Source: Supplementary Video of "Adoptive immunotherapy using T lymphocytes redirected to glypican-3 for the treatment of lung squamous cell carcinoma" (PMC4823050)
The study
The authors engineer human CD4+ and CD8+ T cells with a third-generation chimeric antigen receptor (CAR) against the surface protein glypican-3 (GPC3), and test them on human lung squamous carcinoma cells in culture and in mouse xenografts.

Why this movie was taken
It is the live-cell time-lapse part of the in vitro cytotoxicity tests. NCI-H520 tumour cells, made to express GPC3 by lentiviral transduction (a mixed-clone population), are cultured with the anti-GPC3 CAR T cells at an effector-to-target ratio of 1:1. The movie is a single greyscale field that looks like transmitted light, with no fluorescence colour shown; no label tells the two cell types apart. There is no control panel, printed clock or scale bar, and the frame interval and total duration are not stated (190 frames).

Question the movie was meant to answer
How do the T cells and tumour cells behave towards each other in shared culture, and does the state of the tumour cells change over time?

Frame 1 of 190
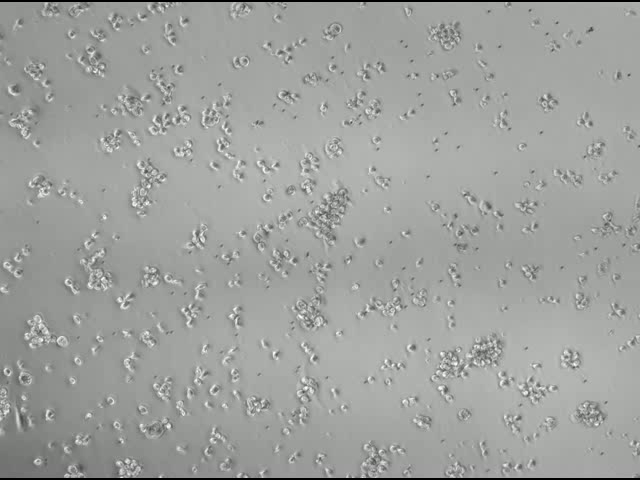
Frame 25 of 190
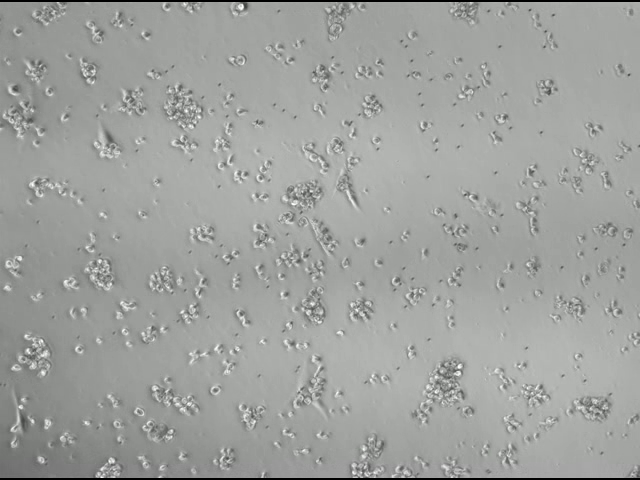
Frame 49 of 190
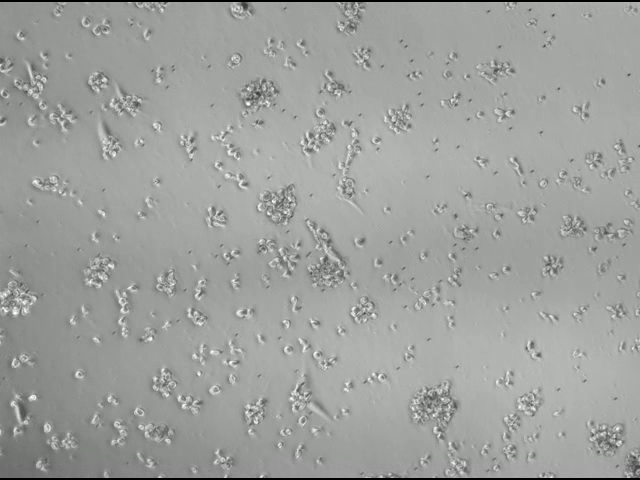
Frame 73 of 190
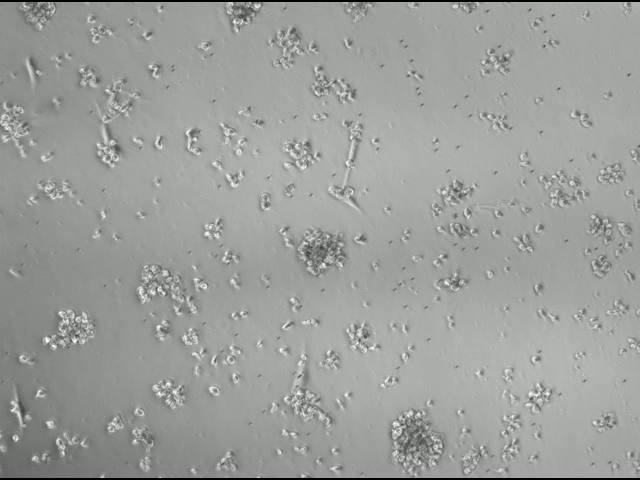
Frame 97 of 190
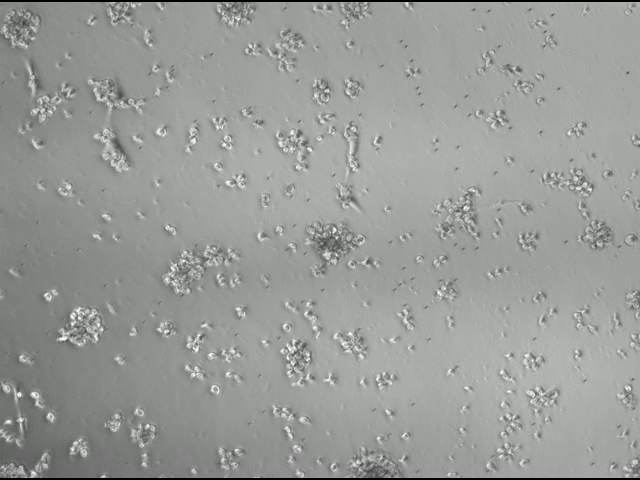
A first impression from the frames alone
The visible spread cells are far too few for a 1:1 mixture, so most tumour cells are unaccounted for or the spindles are something else. The stated effector-to-target ratio is 1:1, yet the notes find only about seven clear spindle sites beside a far larger number of small cells. If only the spindles are tumour cells, most targets were already lost, unevenly seeded, or outnumbered by T-cell growth before filming. Alternatively many H520 cells are rounded and lie in the clumps, so collective 'T-cell' crawling may include tumour cells. A third inference is that some spindles are adherent myeloid or other contaminants of a blood-derived T-cell product, or a minority spread H520 state. Each possibility changes what spindle survival says about CAR killing.

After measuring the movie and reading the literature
Spindle-shaped cells cannot stand for all tumour cells
In an unlabelled film of engineered T cells mixed one-to-one with lung cancer cells, only about ten stretched-out cells are seen among several hundred; some larger round cells are also present and may be tumour cells, but the film cannot say where the missing tumour cells are.

What the film cannot give should come first. No cell is labelled, there is one field and no control, so neither the number of tumour cells nor the true ratio can be measured. The first reader's count nevertheless holds: four or five stretched cells at frame 1, nine or ten over the whole film, among roughly 640 single-cell areas once 114 bead-sized objects are set aside.

Taking spindles as the whole tumour population is not safe. I picked 18 larger round candidates at frame 1. Clear examples are about 11-14 px wide against 7-9 px for small cells. Followed by eye, seven of 18 went along with or were lost under a moving clump, two were touched and left behind, and nine were uninformative or were not single large cells. At least three spindles appear later at sites with no clear spindle at frame 1. The authors' still of H520-GPC3 at one T cell to three tumour cells is mostly round or short cells. Tumour cells in this assay can therefore plausibly be round, and spindle number should not be read as tumour number.

Part of my first argument failed when tested again. An initial comparison suggested that clumps remove large objects more than dots (0 of 5 persisting). With five start frames, two of four static 13-17 px objects persisted after clump arrival, against 34 of 53 dots and 5 of 16 objects of 9-13 px. Clumps displace things they cross, but no preference for larger cells is shown. I claim only that some large round cells leave with clumps.

Nor is the gap closed. Candidates plus spindles make about 30 of some 600 cells. The rest may be hidden, may resemble T cells, may have died early, or may never have been in a T-cell-rich field; I rate that last possibility about as likely as hiding, and both may hold. Growth during filming is a weak explanation, since cell-like area rises about 20%. The supplement gives 24 h of incubation, but not when filming started. Contaminating adherent cells are unlikely after CD4/CD8 selection but are not ruled out.

The text claims that all tumour cells were cleared; I found no count behind this for the video. The nearest opened paper already reports CAR T clusters lifting and carrying tumour cells, and T-cell swarming can be bead-driven. The shortage of spread cells is real, its cause is undetermined, and its value is as a caution about reading unlabelled killing films.

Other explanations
1) The field is truly T-cell-rich (uneven seeding, nominal counts): about 50%, can coexist with the above. The deficit of visible candidates favours it; untestable with one field.
2) Most targets killed before frame 1: about 20%. The supplement says incubation was 24 h; if that is the movie span, about 7.6 min per frame and an early start (inference). Late spreading fits recent plating, but the start time is not stated.
3) T-cell growth during filming: about 10%; mask area rises 57.8k to 69.7k px, about 20%. Growth before filming untested.
4) Spindles are myeloid or other contaminants: about 10%. Methods describe CD4+/CD8+ selection; expanded cells were over 90% CD28+ and CD45RO+, with no CD14 or tumour marker. The IHC shows mostly polygonal adherent cells, a few bipolar, and its panel letters do not match the legend. Not excluded.
5) Beads inflate the raw count: true (114 of 337 objects), but hundreds of cells remain without them.

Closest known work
PMC6891905 (opened) is nearest: CAR T clusters envelop tumour islands, and tumour cells 'are often lifted from the spots and carried around by the CAR T cell clusters'. Same: target cells hidden in and moved by clusters. Differs: labelled myeloma cells, patterned islands, higher E:T, untransduced control. Left as new: at most an unlabelled example with scattered cells, 7 of 18 by eye, without selectivity shown.
PMC7669268 (opened): human CTL and CAR T cells swarm by homotypic signals; anti-CD3/CD28 beads also drive recruitment, so clumping here need not involve tumour cells.
PMC6143661 (search abstract only): LFA-1/ICAM-1 T-cell aggregation.
PMC6542854 (search abstract only): NCI-H520 is epithelial-like.

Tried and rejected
Selective clump capture of large objects: the first result (0 of 5 persisting) did not survive a wider test with five start frames (2 of 4 for 13-17 px and for 13-25 px); unvisited controls mostly stayed (13-17 px: 0 of 6 gone; 9-13 px: 6 of 54 gone; dots: 8 of 188 gone), so clump passage displaces objects of all sizes. Peak counting: counts several peaks per cell. Automatic radial diameter: gave inconsistent values. Size histogram: no clean second peak, doublets included. Stillness as tumour marker: about half of 9-13 px objects also sit still. Dark clump cores: contrast -39 to +25 grey levels, uninformative.

